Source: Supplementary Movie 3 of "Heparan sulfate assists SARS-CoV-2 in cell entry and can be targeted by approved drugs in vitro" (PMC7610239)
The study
The authors ask how SARS-CoV and SARS-CoV-2 enter cells, whether cell-surface heparan sulfate is involved, and how candidate drugs from a screen for blockers of heparan sulfate-dependent uptake act on cells. One candidate is Sunitinib, a receptor tyrosine kinase inhibitor used in cancer therapy.

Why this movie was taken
It is part of live-cell imaging of the actin cytoskeleton in drug-treated cells. A U2OS cell stably expressing Tractin-EGFP, a label for actin filaments, is shown in one greyscale panel (brighter means more label). If it is Movie 3, the cell was imaged after 5 µM Sunitinib for 60 min, and Movie 4 shows the same cell at another confocal plane. The printed clock runs from 0.0 to 473.0 s over 60 frames, about 8 s apart. Scale bar 2 µm.

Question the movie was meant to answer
How do actin filaments in the cell interior and at its edge behave over several minutes in a cell exposed to Sunitinib?

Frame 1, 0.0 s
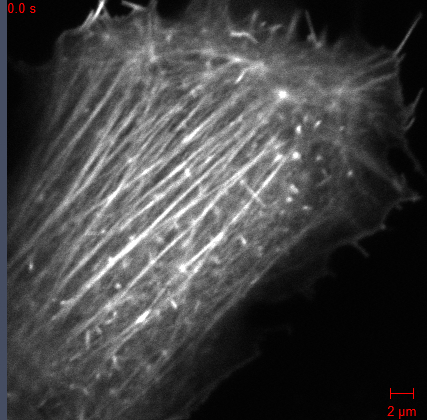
This U2OS cell lays much of its actin in a dense, nearly parallel array that looks like stress fibres, bundles of filaments crosslinked by α-actinin and pulled on by myosin II. In U2OS cells these include ventral fibres held by focal adhesions at both ends and curved transverse arcs that flow inward (PMC4714978). At its margin, actin polymerising against the membrane normally drives thin lamellipodia and finger-like filopodia, while beneath the membrane short-lived branched actin helps endocytic pits pinch inward. That last role matters here because heparan sulfate-bound particles, reportedly including these viruses, can be taken up by endocytosis. Tractin-EGFP reports where filaments are dense, but not myosin, adhesions or membrane.

If this is Movie 3, the cell has already had an hour of Sunitinib, so any early response is over, and the recording tests how actin turns over in the treated state. The array is intact, so the drug has not dissolved it. The authors' caption for Movie 4 places this cell's stress fibres in that other plane, so calling these bundles stress fibres is probable rather than shown. Some carry brighter thickened segments, several end near compact actin foci, and a curved bundle resembling a transverse arc runs just inside the margin. Beyond those ends and between fibres lie scattered dots and short rods, possibly endocytic actin, small protrusions seen end-on or drug-induced clumps; one frame cannot distinguish them. The edge bears spikes and concave stretches, suggesting filopodia or retraction fibres rather than a broad advancing lamellipodium.

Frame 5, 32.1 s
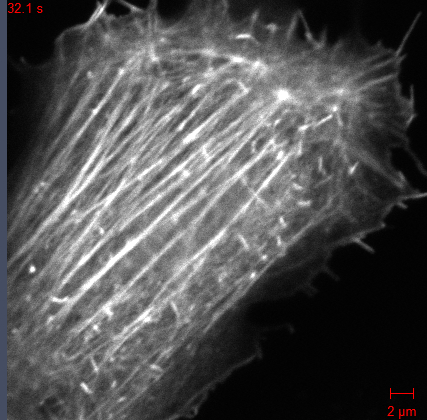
Two actin systems with different lifetimes coexist in this cell. The main stress fibres hold their positions for 32 s, consistent with crosslinked, anchored bundles, while the small actin structures between and beyond them remodel from one 8 s interval to the next. Beside the bright focus at the fibre ends, separate dots give way between 16 and 24 s to a line of rods. A short rod near the opposite end of a thick fibre lengthens to roughly 1.5 µm and bends. One fibre's thickened segment frays into a fork and dims, so parts of bundles also reorganise.

Growth over seconds suggests local polymerisation, although tilting into the focal plane could also lengthen a rod. These lengths weaken a simple endocytic-pit explanation for the rods, and most stay within about a micron, unlike steadily propelled actin comets. Small surface protrusions or anchored actin bundles remain plausible. At the margin, some spikes extend or swing without a broad advance. Without an untreated cell, none of this can be assigned to Sunitinib.

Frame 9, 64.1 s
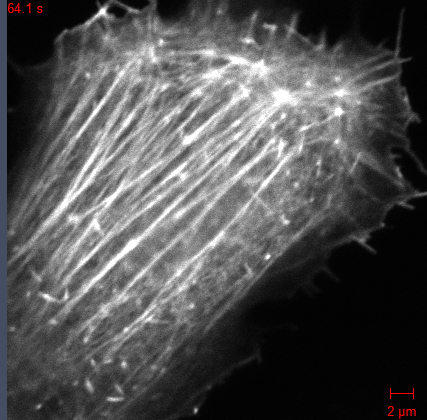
The cell keeps its stress-fibre framework in place while much of its small-actin population is replaced within half a minute. On the flank beyond the fibre ends, most rods present at 32 s are gone or reduced to dots, and the line of rods beside the bright focus fades to a faint strand with a bright spot at its end. Elsewhere rods appear: a dot among the fibres becomes a rod lying across them, and the bent rod extends to nearly 3 µm with a second, upturned arm.

One compact spot stretches into a thin rod and dims between 40 and 64 s. That is what an upright bundle would do on tilting into the focal plane, so some apparent growth is probably reorientation, strengthening the case for small surface protrusions; disassembly could also contribute to the dimming. At the margin, a filopodium or retraction fibre about 4 µm long swings upright with little length change, showing that slender actin protrusions here can pivot.

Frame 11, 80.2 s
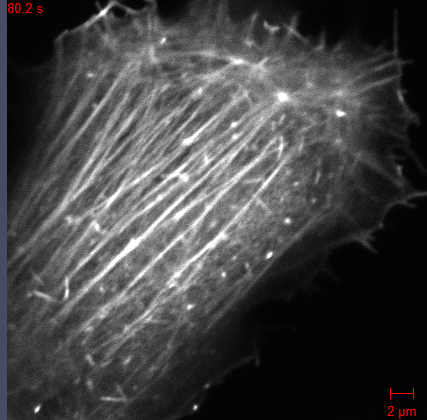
The cell is thinning the actin around several foci at its stress-fibre ends, or this plane is slipping away from it. One focus fades stepwise to a small fork, a neighbour nearly vanishes, and the brightest shrinks to a compact core. The hazy mesh dims over much of the cell body as new dots sharpen between fibres, so a slight focal shift probably contributes and I would not call this drug-driven disassembly. The long fibres keep their courses, so the contractile framework is not collapsing.

The strand beside the brightest focus is almost gone, yet the spot at its far end persists, suggesting that the two are separately maintained. Near the opposite fibre ends, the bent rod's upturned arm roughly doubles to 2 µm while its joint with the other arm barely moves. That fits polymerisation or tilting of an anchored bundle better than a freely propelled comet. At the margin, protrusions pivot and bend without advance.

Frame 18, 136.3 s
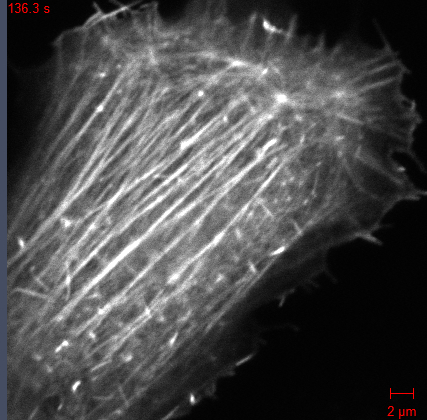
The cell keeps its contractile array intact while rebuilding actin at individual fibre ends. Two neighbouring stress fibres were joined by a hairpin near the brightest focus. That link fades by about 96 s, separate bright ends follow by 112–120 s, and one fibre then carries a thick terminal segment. The cell has probably lost a thin actin connection and gathered filaments at the tip, though a shift in focus could contribute.

The bent rod's two arms have come apart by 112 s, leaving a gap of over a micron, yet both lengthen to nearly 3 µm. They were therefore probably two abutting bundles, not one bundle with an anchored joint as I suggested. Elsewhere a spot appears at 88 s, stays nearly in place and elongates over 48 s, while a flank dot becomes a rod. Slow, local growth like this fits anchored bundles or small protrusions better than comets. At the margin, a long filopodium or retraction fibre leans over, again without broad advance.

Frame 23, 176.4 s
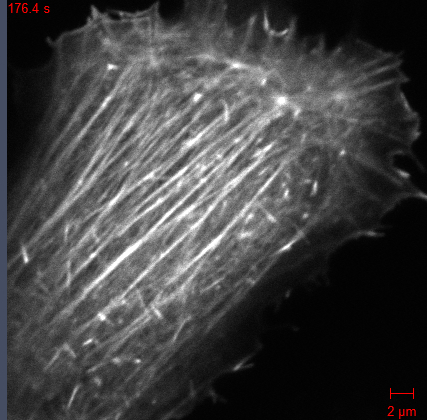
The cell repeatedly turns compact actin spots into thin rods while its stress-fibre array holds its course. Beside one fibre end, a spot extends steadily to roughly 1.5 µm over 40 s with its base nearly fixed. Near the opposite fibre ends, a bright clump opens into two arms by about 152 s, and the arms then lengthen and dim. This shared spot-to-rod sequence fits short upright bundles tilting into the focal plane, probably combined with polymerisation. Both are expected of small surface protrusions and neither needs a propelled comet. The earlier pair of separated rods meanwhile fades, so such bundles last only a minute or two.

The thick terminal segment I described loses its excess label by 176 s, so that gathering of filaments was temporary. At the margin, a bright actin clump becomes a thin concave arc between two spikes, perhaps a bent filopodium or a membrane edge stretched between them. There is still no broad advance.

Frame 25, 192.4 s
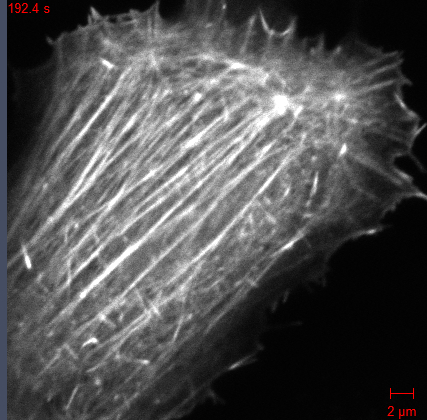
The cell's actin focus, where several fibres converge, looks rebuilt: compact until 184 s, it is roughly 1.5 µm wide and brighter by 192 s. Filament gathering or contraction at this node is possible. However, fibres, the haze between them and especially the thin edge brighten together within 8 s, parts of the edge by more than a third. A shift of the focal plane toward the level of the edge probably accounts for much of it. More surely, the focus and the nearby actin arc have crept inward by about 0.5–0.6 µm since 0 s, while the flank margin has not followed. That suggests slow inward flow, as in transverse arcs, rather than drift of the whole cell.

The small bundles are out of step with one another. On the flank, one rod extends from about 1.2 to nearly 2 µm and a nearby dot becomes a short rod. A spot near another fibre end also elongates. Meanwhile, the rod that had grown beside a fibre end shrinks to a faint stub. Opposite changes at the same time argue against focus alone and fit independent assembly, tilting and loss. At the margin, a bright spike appears by 192 s, probably a filopodium extending or swinging into the plane, and the concave arc persists.

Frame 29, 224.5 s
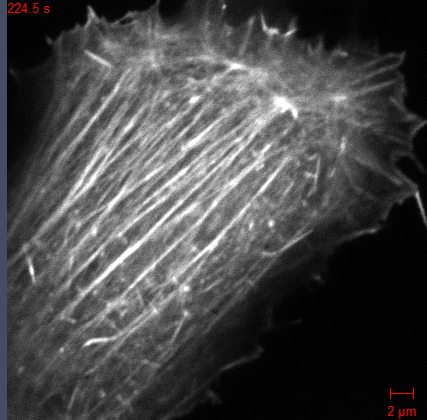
The cell keeps extending short actin bundles from fixed ends while its stress fibres hold course. Near the fibre ends at the far end of the actin arc, a rod lengthens from about 1.1 to 2.4 µm with its inner end nearly still, and near the opposite ends a curved bundle doubles to almost 3 µm, mostly after 208 s. Polymerisation or tilting fits both. A third rod instead shifts up to about 1 µm lengthwise, both ends moving, so not every bundle is anchored. Slow sliding or carriage by moving membrane is possible, and propulsion is not excluded.

Beside the convergence focus, a short rod that has kept its place since about 144 s brightens by 208 s and touches the focus by 224 s as the focus narrows. Such lasting neighbours suggest a separate actin body meeting the focus, not new material budding from it. A neighbouring stress fibre loses roughly 2 µm of its faint visible tip, probably through local disassembly or the tip leaving focus. On the flank, a dot becomes a side arm touching a longer rod, again resembling abutting bundles.

At the margin, a spike at least 3 µm long swings downward and the concave arc kinks, without broad advance.

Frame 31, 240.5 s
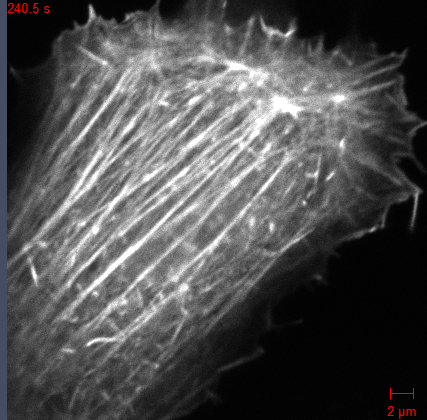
The cell's convergence focus and the short rod beside it now appear as one irregular node about 2.5 µm wide, and a neighbouring focus brightens. Pulling together by myosin or local polymerisation would both produce this. However, the nearby actin arc, the haze and the thin edge brighten as well, so a focal shift and glare probably blend two close structures, and I would not call it fusion or gathering. The long fibres keep their courses.

The small bundles again change independently. Near the opposite fibre ends, a dot becomes a rod about 1 µm long, and a thin strand now links a fibre-associated spot to the rod below it. On the flank, the rod with the side arm loses its hooked end and thins below, while its neighbour brightens, so focus alone is a poor explanation.

At the margin, the 3 µm spike pivots about 25° around a nearly fixed base, again without broad advance.

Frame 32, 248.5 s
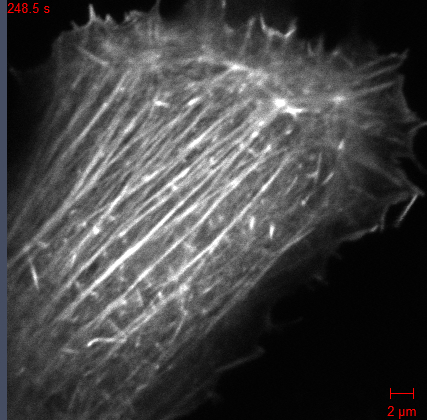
The cell's convergence node shows two bodies, a compact focus and a bow-shaped piece less than 2 µm away, as the surrounding haze and neighbouring foci dim. The thin edge dims most, by about a quarter, while the stress fibres keep their width and the dots among them dim about as much as the fibres. A small shift of the focal plane away from the level of the edge explains this combination best, so the node need not have lost filaments or split. The fibres keep their courses.

The flank's rod and side arm persist, and the neighbouring short rod extends only slightly, from about 0.9 to 1.2 µm, so these bundles change little in 8 s.

At the margin, the 3 µm spike swings roughly another 25° toward the cell about its base, with little length change. Such pivoting probably reflects forces at the base or drift of a free shaft, rather than growth.

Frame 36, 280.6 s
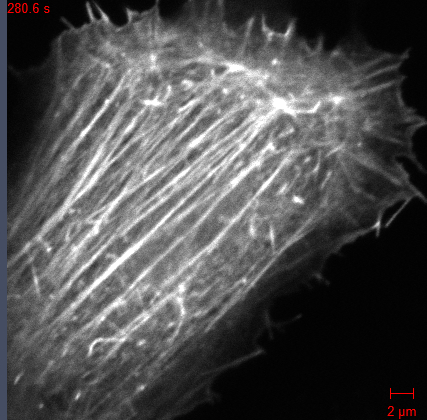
The cell keeps its stress-fibre framework while extending actin strands from existing spots. At the convergence node, the bow-shaped piece lengthens from under 2 to nearly 3 µm by about 264 s, and its far end then bends upward by 280 s. Near the opposite fibre ends, a spot at a branch point flares by 264–272 s, then dims as the curved strand below it brightens. This could be filaments assembling outward from the spot or a bundle tilting into view; this label cannot show flow of material.

On the flank, a dot becomes a bright rod about 1 µm long while two neighbouring rods lengthen. At 280 s fibres, dots, haze and especially the thin edge all brighten together, which suggests a focal shift back toward the level of the edge, but it cannot readily explain these earlier, staggered changes.

At the margin, slender spikes appear or lengthen without broad advance. The 3 µm spike shifts about 1 µm bodily, so its base is less fixed than I suggested.

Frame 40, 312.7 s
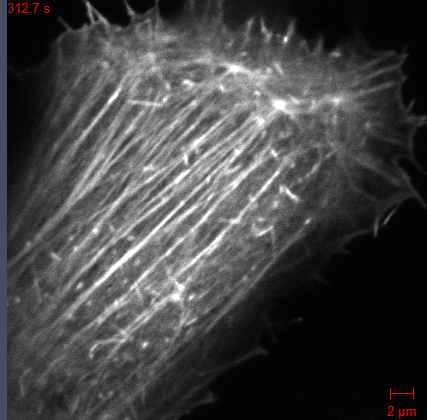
The cell keeps its stress-fibre array while several small bundles change orientation as well as length. Near the lower-left fibre ends, a short rod shrinks to a compact dot by 288 s, stays a dot until about 304 s, then reopens from nearly the same point in the opposite direction by 312 s, again roughly 0.8 µm long. Tilting through upright about a fixed end explains this better than disassembly and regrowth, and fits a small protrusion. On the flank, by contrast, a rod doubles to about 1.8 µm with one end nearly still, so polymerisation remains possible.

Near the opposite fibre ends, the curved strand fades from about 304 s as two spots at its branch point brighten, the reverse of the earlier sequence. This weakens one-way outward assembly there. The bow-shaped piece by the convergence node also nearly vanishes, although sharper interfibre dots suggest a focal shift contributes. At the margin, the concave arc breaks up into separate spikes, without broad advance.

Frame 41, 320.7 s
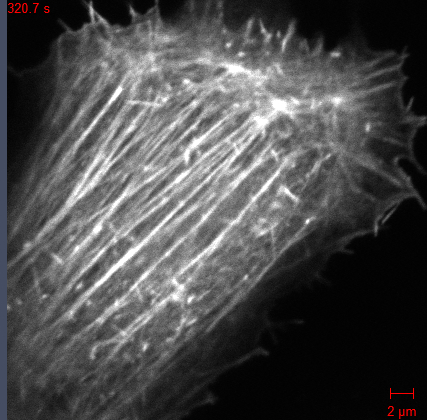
The cell's stress fibres keep their courses and hardly change in width, but fibres, the haze between them and especially the thin edge all look brighter. Brightening everywhere within 8 s, strongest at the edge, is best explained by the focal plane shifting toward the level of the edge, not by new bundling or contraction.

Against that background, a short rod just off the tip of one fibre now meets it as a hook. Growth or tilting could close the gap, but close structures here can overlap in projection, so I would not call it fusion. On the flank, the angled rod pair fades to a hazy spot while a longer rod nearby persists. The two spots at the branch point near the opposite fibre ends also dim, so their brightening was brief.

At the margin, a short protrusion curls into a hook near the flank, probably a bending filopodium or membrane fold, again without broad advance.

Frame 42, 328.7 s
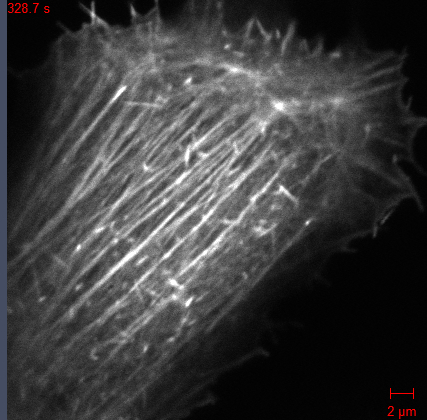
The cell's short actin bundles stand out more clearly as the haze and the convergence node dim, reversing the change at 320 s. The fibres keep their courses and width. The thin edge, including faint spikes on the flank margin, loses about 30%, whereas fibres and the dots among them lose only about 12–15% of their height above the haze. The focal plane has therefore probably moved away from the level of the edge, perhaps up from the substrate, rather than the cell having lost filaments. Because dots and fibres dim alike, this does not show that the short bundles lie above the fibres, as upper-surface protrusions would.

Between the fibres, a small branched body sharpens beside the hook, a fibre-end spot gains a short angled arm, and a side arm appears against another fibre. Growth is possible, but refocusing alone could reveal all three. The hook itself persists unchanged. On the flank, the hazy spot regains a distinct arm, so the fading I described at 320 s was probably at least partly defocus. The margin still makes no broad advance.

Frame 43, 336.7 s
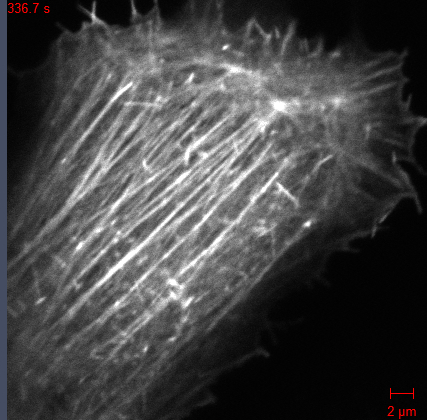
The cell's stress fibres keep their courses and width while fibres, dots, haze and edge all regain brightness. The focal plane has probably drifted back toward the level of the edge, as at 320 s, so the brighter convergence node need not mean new actin.

Against that drift, individual ends still change. One fibre's bright terminal segment reaches about 0.6 µm farther and now bends slightly, by filament addition or by its tip coming into focus. The hook off another fibre has kept its form through both focal states, so it is probably not far from the fibre in depth, although physical joining remains unproven. Nearby, a fibre-end spot opens into a short curved rod while the branched body becomes more compact. The side arm noted at 328 s fades, as an out-of-plane bundle would.

On the flank, the angled pair loses its short arm and leaves one straight rod about 2.5 µm long, consistent with tilting or separate loss of the arm. The margin makes no broad advance.

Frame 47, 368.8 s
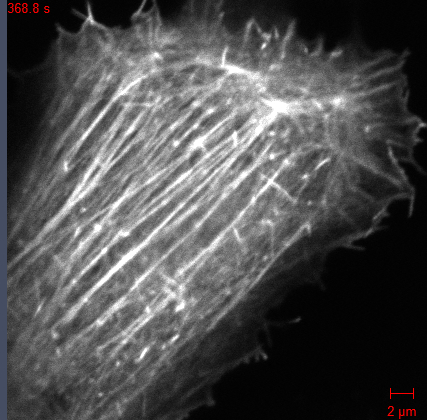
The cell lengthens several short actin bundles at different times while its stress fibres hold course. Beside the arc of actin near the convergence node, a spot stays compact until 344 s, then becomes a rod about 1.4 µm long that reaches the arc by 360–368 s. On the flank, the straight rod extends from about 2.5 to 3.5 µm across a fibre tip, its outer end moving little. Local polymerisation or tilting fits both, and contact with arc or fibre may only be overlap.

One fibre's bright terminal segment now blends into a curved strand continuous with the arc. New filaments may bridge them, but a focal shift could reveal an existing connection.

The hook loses its form by 352 s, so it was short-lived too. Near the opposite fibre ends, the branch-point spots briefly outline a ring, then fade to a cross with one bright spot.

At the flank margin a spike appears by 360 s, without broad advance.

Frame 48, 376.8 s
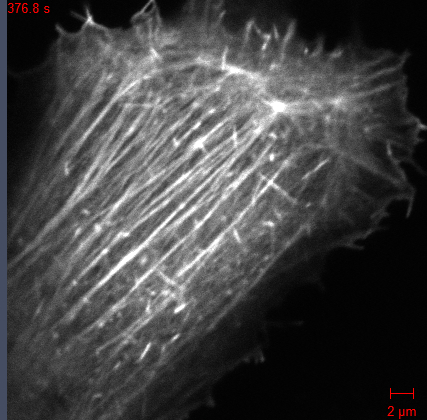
The cell's short actin bundles stand out again while the haze and the arc beside the convergence node dim. The faint flank-margin spikes fade most, by about a quarter, while fibres and dots dim about equally, the combination seen at 328 s. The focal plane has probably moved away from the level of the edge again rather than the cell having lost filaments. The fibres keep their courses and width.

Near the fibre ends opposite the focus, a rod lengthens from about 1.2 to 1.7 µm, one end nearly still, and a spot by a neighbouring fibre opens into an upright rod just under 1 µm long. At the branch point, the bright spot becomes a rod about 1 µm long and the cross resolves into a straighter strand with separate dots. On the flank, a spot and curved rod now form one straight line about 2.6 µm long, while the 3.5 µm rod persists. Refocusing alone could reveal much of this, but one fixed end again fits tilting or polymerisation of anchored bundles. The margin makes no broad advance.

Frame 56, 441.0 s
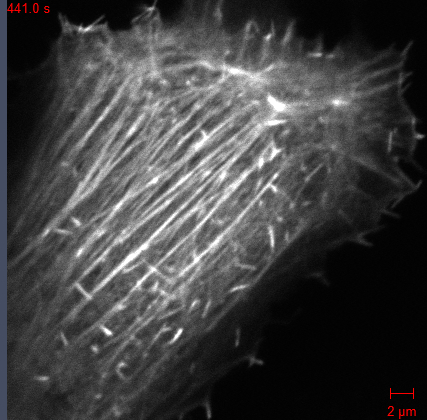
The cell moves many small actin structures from dots to rods over a similar stretch of time, while its long fibres keep their courses. Near the lower-left fibre ends, a dot holds its place until about 409 s, becomes a short rod by 417 s, and by 433 s crosses about 1.6 µm to a bright spot on the next fibre. On the flank, another dot reaches about 2 µm, and a third, out toward the margin, becomes a rod after 417 s.

These rods point in different directions, so drift or common flow is a poor explanation. Upright bundles tilting into view, with or without polymerisation, remain likelier; their shared timing leaves room for a focal contribution.

Nearby, a short rod curls into a C, showing that these bundles can bend. The 3.5 µm flank rod survives until about 417 s, then shrinks to a stub, so assembly and loss still overlap. A new rod also appears beside the convergence focus. Marginal spikes rearrange without broad advance.

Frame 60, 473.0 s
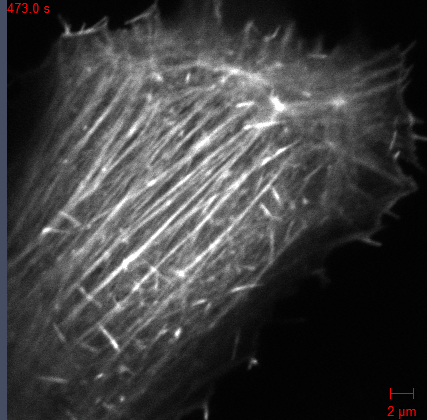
The cell ends the recording still converting spots into rods while its stress fibres keep their courses. Beside the convergence focus, one rod lengthens from about 1.8 to 2.7 µm: its outer end advances about 1.6 µm, while its focus-side end first follows, then holds nearly still. A spot appearing by 449 s becomes a second rod about 1.5 µm long. Near the fibre ends opposite the focus, another grows from about 1.1 to 2.4 µm from a nearly fixed end. These tips advance at roughly 0.04–0.05 µm/s, similar to the 0.067 µm/s average growth of filopodia in HeLa cells (PMC6689027), so polymerisation of bundles is plausible; tilting remains possible. Several rods lie crosswise to the fibres but extend in opposite directions, arguing against one common flow.

Meanwhile the C-shaped rod breaks into dots, and a forked fibre end straightens into a beaded segment, perhaps by alignment of filaments or a focal change.

Over 473 s, durable parallel bundles coexist with small bundles mostly lasting a minute or two. The arc and convergence focus have crept about 1 µm inward, and a stretch of margin beyond the fibre ends near the arc has drawn back about as far, while the flank margin shows no matching shift. That is probably slow inward flow or contraction. Marginal spikes move without broad advance. This recording alone cannot isolate Sunitinib's contribution.

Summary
This U2OS cell keeps two actin systems with very different lifetimes. Its parallel bundles, probably stress fibres that normally bear tension between anchorage sites, keep their courses from 0 to 473 s, although individual tips and links change (a hairpin between two fibres is lost by 96–120 s). The array is not static: the actin arc and convergence focus creep about 1 µm inward and a nearby stretch of margin draws back similarly, while the flank margin does not follow, which suggests slow inward flow or contraction. Between and beyond the fibres, short actin bundles turn over in a minute or two. Spots open into rods, bend, fade and are replaced: one extends to about 1.5 µm over 136–176 s, a flank rod reaches 3.5 µm by 368 s and shrinks after 417 s, and a rod beside the convergence focus reaches about 2.7 µm by 473 s. One end often stays nearly still, which fits polymerisation or tilting of anchored bundles, probably small surface protrusions. At the margin, filopodia or retraction fibres pivot, bend and rearrange without broad advance. Several apparent gains and losses, notably around 192, 248 and 320–337 s, probably reflect focal shifts, because the thin edge changes most.

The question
The movie answers partly. Interior filaments divide into lasting parallel bundles and short ones that lengthen, reorient and disappear independently; comparing 0.0, 176.4, 336.7 and 473.0 s shows both. The edge is active but makes no broad advance, with a spike swinging at 240–248 s and a concave arc seen at 176 s breaking into spikes by 312 s. A single plane cannot separate polymerisation from tilting, or place rods on the upper or lower surface; the authors' caption puts the stress fibres in Movie 4's plane. If this is Movie 3, parallel bundles persist after an hour of Sunitinib. The paper's untreated cell (Movie 1) shows far fewer short rods lying across its fibres, about 0.1 per 100 µm² against roughly 0.8 here, and that same cell 15 min after the drug (Movie 2) shows slightly more, about 0.2. This is suggestive, but the hour-treated cell is a different one, possibly at a different depth, with one cell per condition. Uptake was not imaged.

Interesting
First, a rod shrinks to a dot by 288 s and reopens in the opposite direction by 312 s. It may be an upright protrusion pivoting about its base. I am moderately confident; fast volumetric imaging with a membrane label would test this, and labelled virus or heparan sulfate could show whether particles bind there.

Second, several rods lie across the fibres at 433–473 s, and some do so throughout, with no clear rise in number during the recording. They could be protrusions lying above or below the fibres or bundles linking them. I cannot choose; three-dimensional super-resolution with α-actinin and fascin markers could, and counting rods in many treated and control cells would show whether the drug makes them accumulate.

Third, the actin focus where fibres converge persists throughout while creeping about 1 µm inward with the arc. It may be a durable mechanical node carried by transverse-arc-like flow, which in other U2OS cells runs inward (PMC4714978), or dragged as the nearby margin retracts. I am confident of the movement but unsure of its cause; imaging myosin II and paxillin, then cutting the node by laser, would test whether it bears tension.

